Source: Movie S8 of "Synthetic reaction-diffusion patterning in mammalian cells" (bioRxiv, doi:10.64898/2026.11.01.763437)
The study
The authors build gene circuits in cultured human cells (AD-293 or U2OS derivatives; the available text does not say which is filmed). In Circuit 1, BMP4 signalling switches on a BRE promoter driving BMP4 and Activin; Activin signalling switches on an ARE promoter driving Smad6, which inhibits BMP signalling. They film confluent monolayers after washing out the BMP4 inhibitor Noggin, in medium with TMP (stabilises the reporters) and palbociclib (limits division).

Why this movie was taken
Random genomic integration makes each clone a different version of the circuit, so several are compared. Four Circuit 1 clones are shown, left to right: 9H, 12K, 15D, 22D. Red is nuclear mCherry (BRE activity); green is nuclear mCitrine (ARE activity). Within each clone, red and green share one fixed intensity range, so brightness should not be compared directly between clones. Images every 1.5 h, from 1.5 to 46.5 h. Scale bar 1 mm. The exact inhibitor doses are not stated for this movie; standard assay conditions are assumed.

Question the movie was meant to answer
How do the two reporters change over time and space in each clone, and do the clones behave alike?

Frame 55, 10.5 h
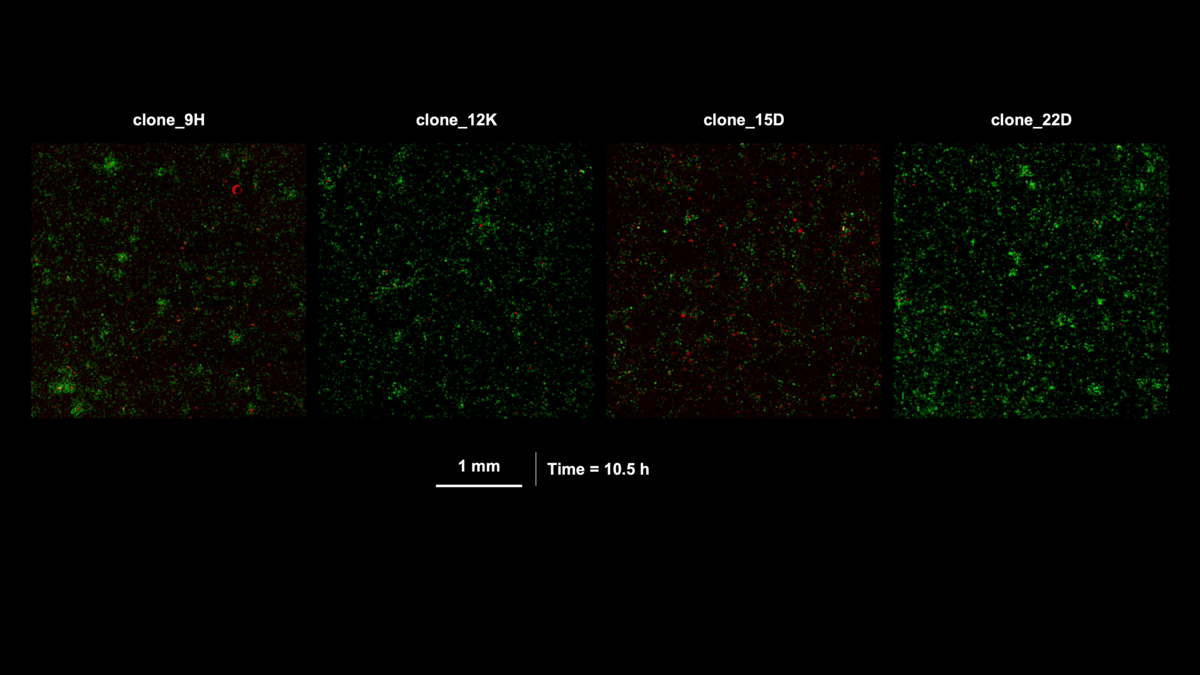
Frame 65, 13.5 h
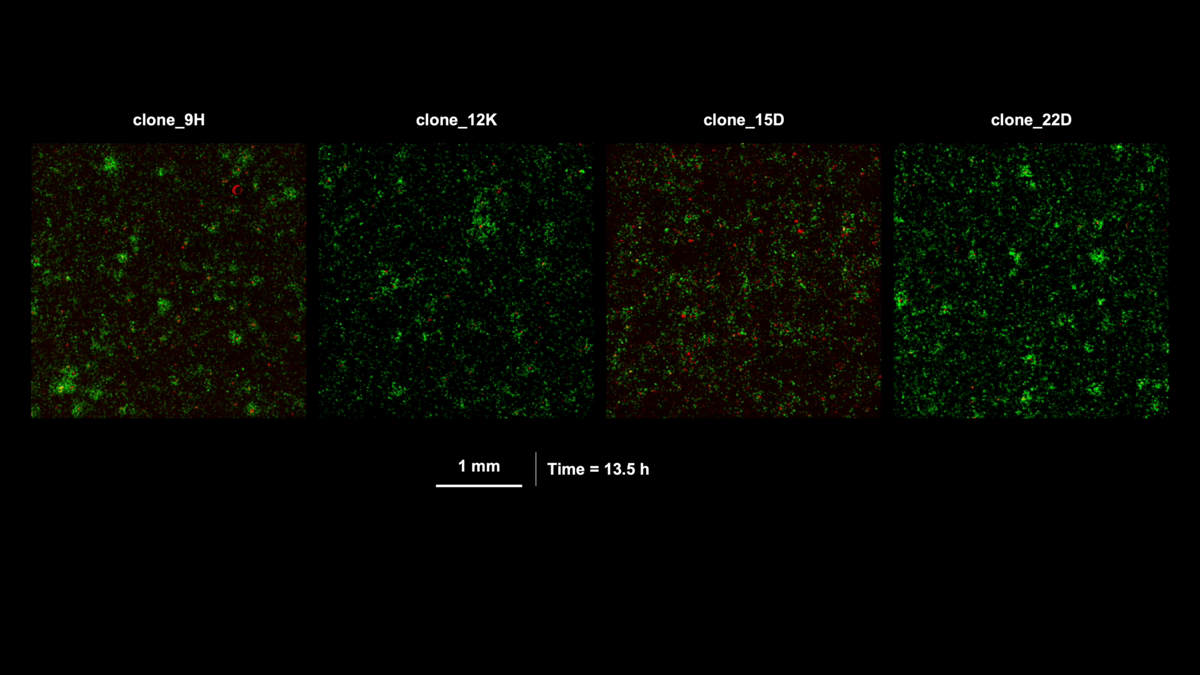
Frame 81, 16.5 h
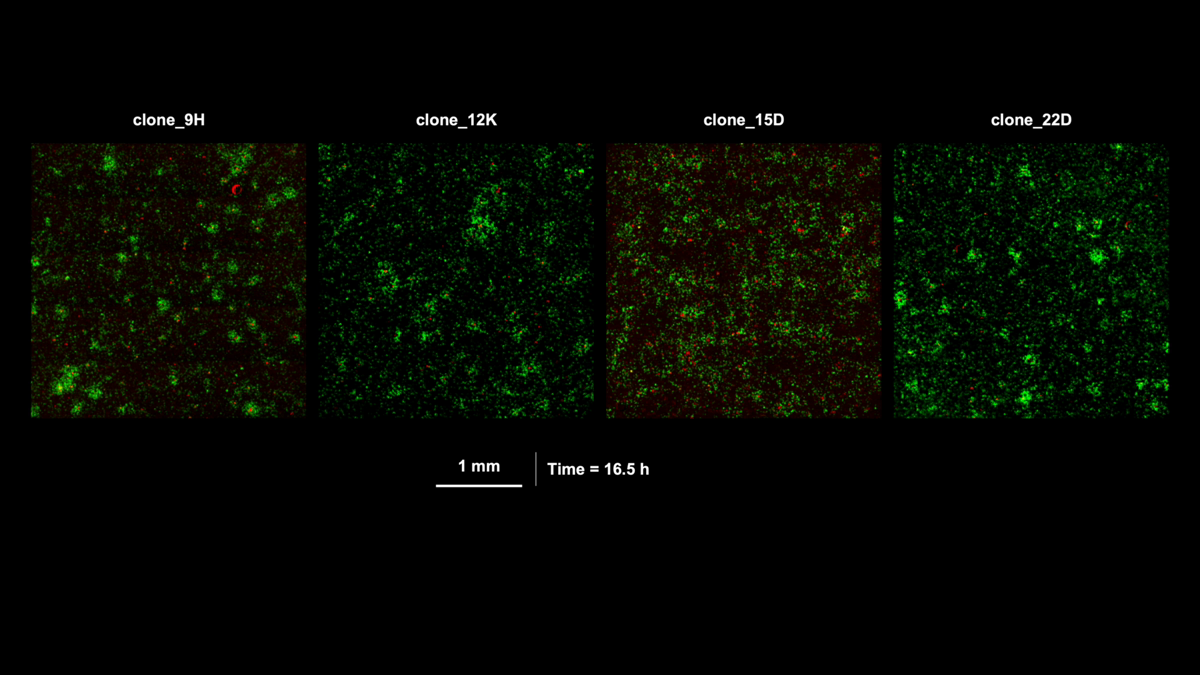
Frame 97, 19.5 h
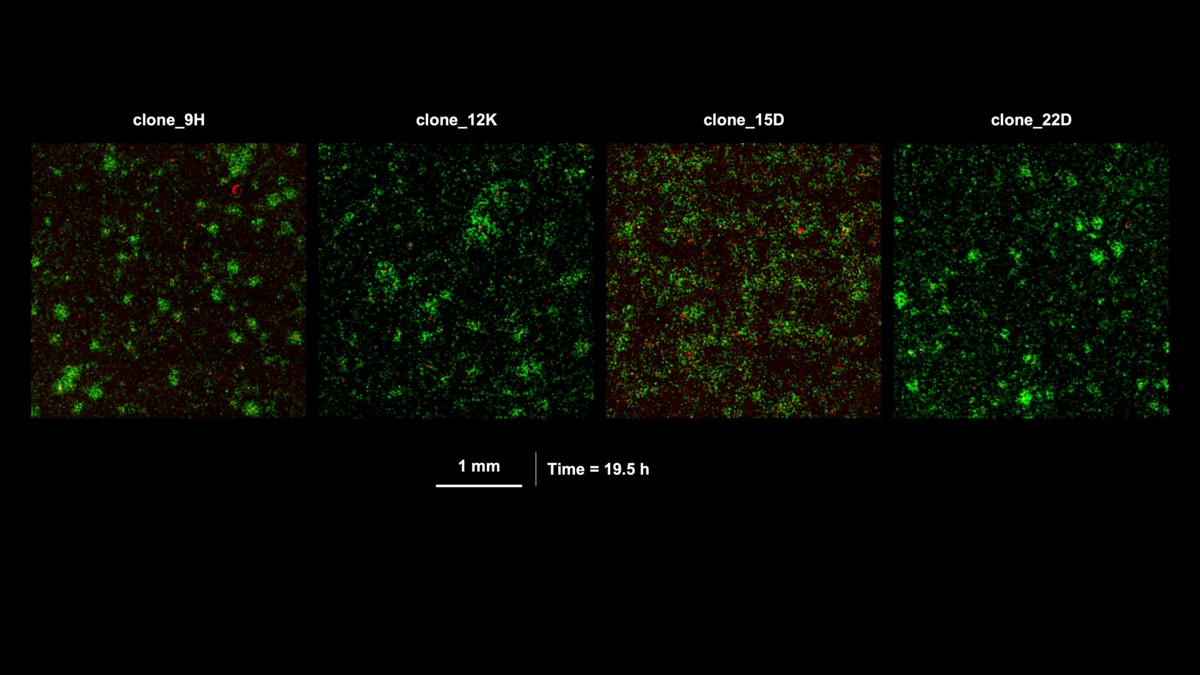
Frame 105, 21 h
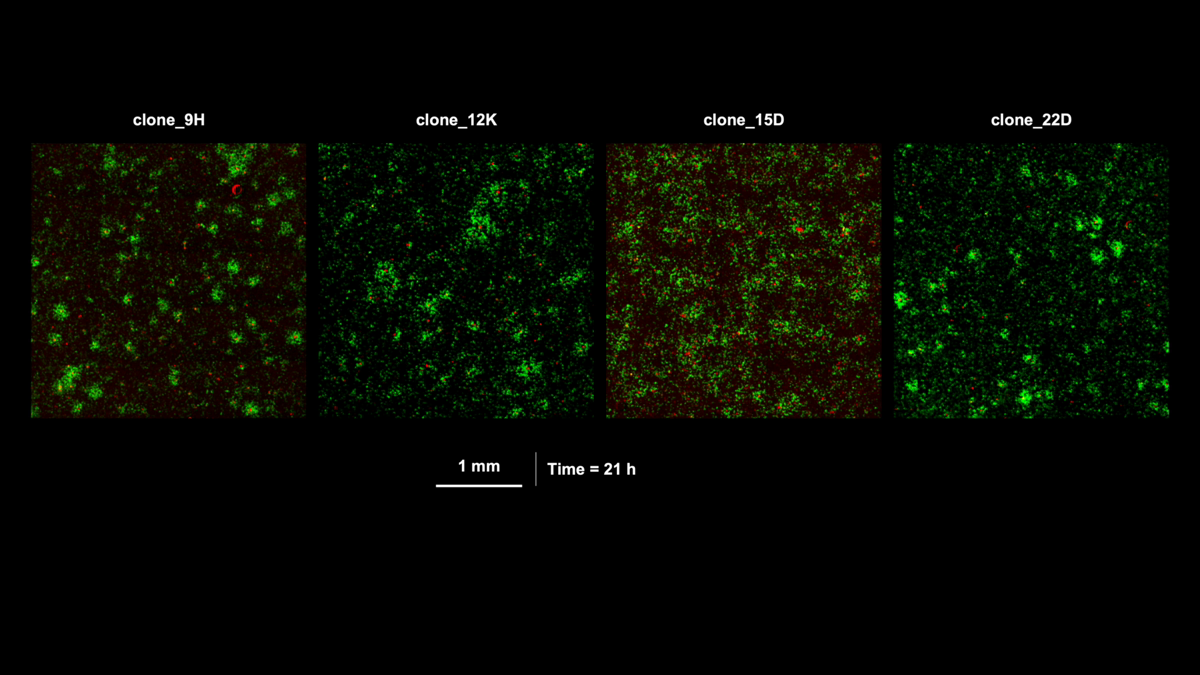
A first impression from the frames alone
A single 15D BRE source fades, and its ARE neighbourhood shrinks with it, inside an apparent plateau. Seen: this nucleus is among the brightest mCherry-positive ones at 10.5 to 16.5 h and carries a dense mCitrine group by 16.5 to 21 h. From about 22.5 h its mCherry weakens. By 27 to 33 h it is a faint mixed spot, and the group contracts to a small remnant. The notes describe 15D as holding both reporters without BRE loss, so this is a local counterexample. Inference: it may be real BRE shutdown (Smad6 acting in the source, or cell death) followed by loss of Activin supply to neighbours. That is the sequence the circuit predicts and the field average would hide. Loss of mCherry is more telling than persistence because TMP stabilises the reporter. Alternatives are focus drift, detachment, or dilution by a residual division.

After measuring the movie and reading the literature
One local Activin-response patch fades in clone 15D
In one place in clone 15D, cells around an early bright BMP-reporting spot lost their Activin reporter within about half a day while a second spot 200 µm away brightened; the first spot mostly spread out and did not vanish, this is a single event, and the paper already describes regressing domains in its main clone.

In this circuit a BMP-active cell should send Activin, neighbours should switch on the ARE reporter with Smad6, and BMP signalling should then be damped. The first reader thought one source in clone 15D faded and took its neighbourhood with it.

Against a wide claim first. This is one event. Testing whether lost patches have a brightening source nearby, as competition would predict, gave 4 of 17 lost patches and 18 of 66 kept ones over the four clones, and 1 of 5 against 6 of 21 in 15D: no support. In 15D, mCitrine-rich BRE spots fell below the field mean about as often as rich random positions, 8 of 33 against 19 of 90. Smad6, Activin and cell viability cannot be read from the movie.

What is seen. mCitrine within 100 µm of the spot falls from about 49 at 16.5-19.5 h to 20 by 30 h and 16 by 36 h while the panel rises, without movement of the nuclear texture. The spot's peak halves, but its summed mCherry is down only about 15% at 27 h and it is present at 46.5 h; it mostly spreads. On reporter levels the neighbours fade first, the reader's own refutation condition. A red spot 200 µm away triples by 24 h and becomes the centre of the remaining mCitrine.

What is inferred. At 0.1 µM TMP mCitrine has a half-life of about 12.4 h. The local fall, 8.4 h near the spot and 12.9 h at the group centre, implies that ARE expression was essentially off by about 21 h. If mCherry decays alike, BRE production in the spot had dropped to about 0.3 by 15 h, before ARE production reached zero. That is the order the circuit predicts, but mCherry's half-life was not measured, its inferred production never reaches zero before late times, and debris from a dead cell would look similar.

Elsewhere. Red spots inside lost patches did worse than inside kept ones in all four clones, never significantly. In 22J one BRE cluster in Movie S4 fades between growing ones, and 16% of 120 red spots fade in S1 against 3% of 120 when Activin is blocked.

The paper reports regression of domains for 22J. Fig. S14 plots the same 15D field without marking the event, and the text describes only a broad mCitrine rise. What is left is one local example in the ARE channel of another clone: real, ordinary for this circuit, and of unproven cause. Raw images, a nuclear marker and an mCherry half-life would settle it.

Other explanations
1. Death, extrusion or rounding of A, leaving mCherry debris, then loss of Activin (about 25%). For: ragged, spreading spot with retained total; mCitrine falls faster than reporter decay. Against: gradual, still present at 46.5 h. Untestable without brightfield.
2. Chance fluctuation and selection of a bright spot, with C's rise a coincidence (about 20%). For: mCitrine-rich random positions in 15D fall below the panel mean as often as BRE spots, 19 of 90 vs 8 of 33, and the neighbour test was negative. Against: A's loss is deep; only 4.2% of rich discs have a half-time under 12.4 h, in 13 patches, and A's is the largest.
3. Bulk migration of mCitrine-positive cells towards C (about 5%). Against: net displacement under 1 px. Single cells were not tracked.
4. Focus, illumination or display change (about 5%). Against: C rises at the same time.
Separately, the apparent dimming of A itself may be several nuclei or a residual division spreading apart; this fits with any of the above and does not explain the mCitrine loss.

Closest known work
Nearest: source preprint 10.64898/2026.11.01.763437 (opened): same circuit, domains that regress beside persisting ones; differs in clone (22J) and channel (BRE). Left as new: one 15D example in the ARE channel, with both reporters timed.
PMC6303393, Nodal-Lefty in HEK293 (opened, passages): activator-inhibitor domains that stay nearly fixed after 36 h; the passages read do not describe a domain being lost.
PMC13232235, JAPI synNotch circuit (opened, passages): synthetic activation-inhibition patterns; the passages returned did not describe domain regression.
PMC5955598, PMC3882759 (openings only, not opened): stochastic or oscillatory Turing patterns; no matching observation seen.

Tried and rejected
Handover to a rising neighbour as a general rule: negative, 4 of 17 lost vs 18 of 66 kept patches. Green gain of neighbours: no significant difference in any clone (p 0.08-0.66). BRE spots losing mCitrine more often than other rich places: no, 8 of 33 vs 19 of 90 in 15D. Same comparison elsewhere: 9H 5 of 21 vs 17 of 55, 12K 6 of 38 vs 12 of 64, 22D 6 of 20 vs 21 of 44, also no excess at BRE spots. mCherry loss leading on levels: rejected. Migration and drift: rejected at the resolution available. Spearman between mCherry and mCitrine change (0.45 in 15D, 0.37-0.55 elsewhere) not used, because green leaks into red and S2, with almost no mCitrine, also gives 0.34. Locating the S4 cluster in S1: inconclusive. Four literature searches: no match found.

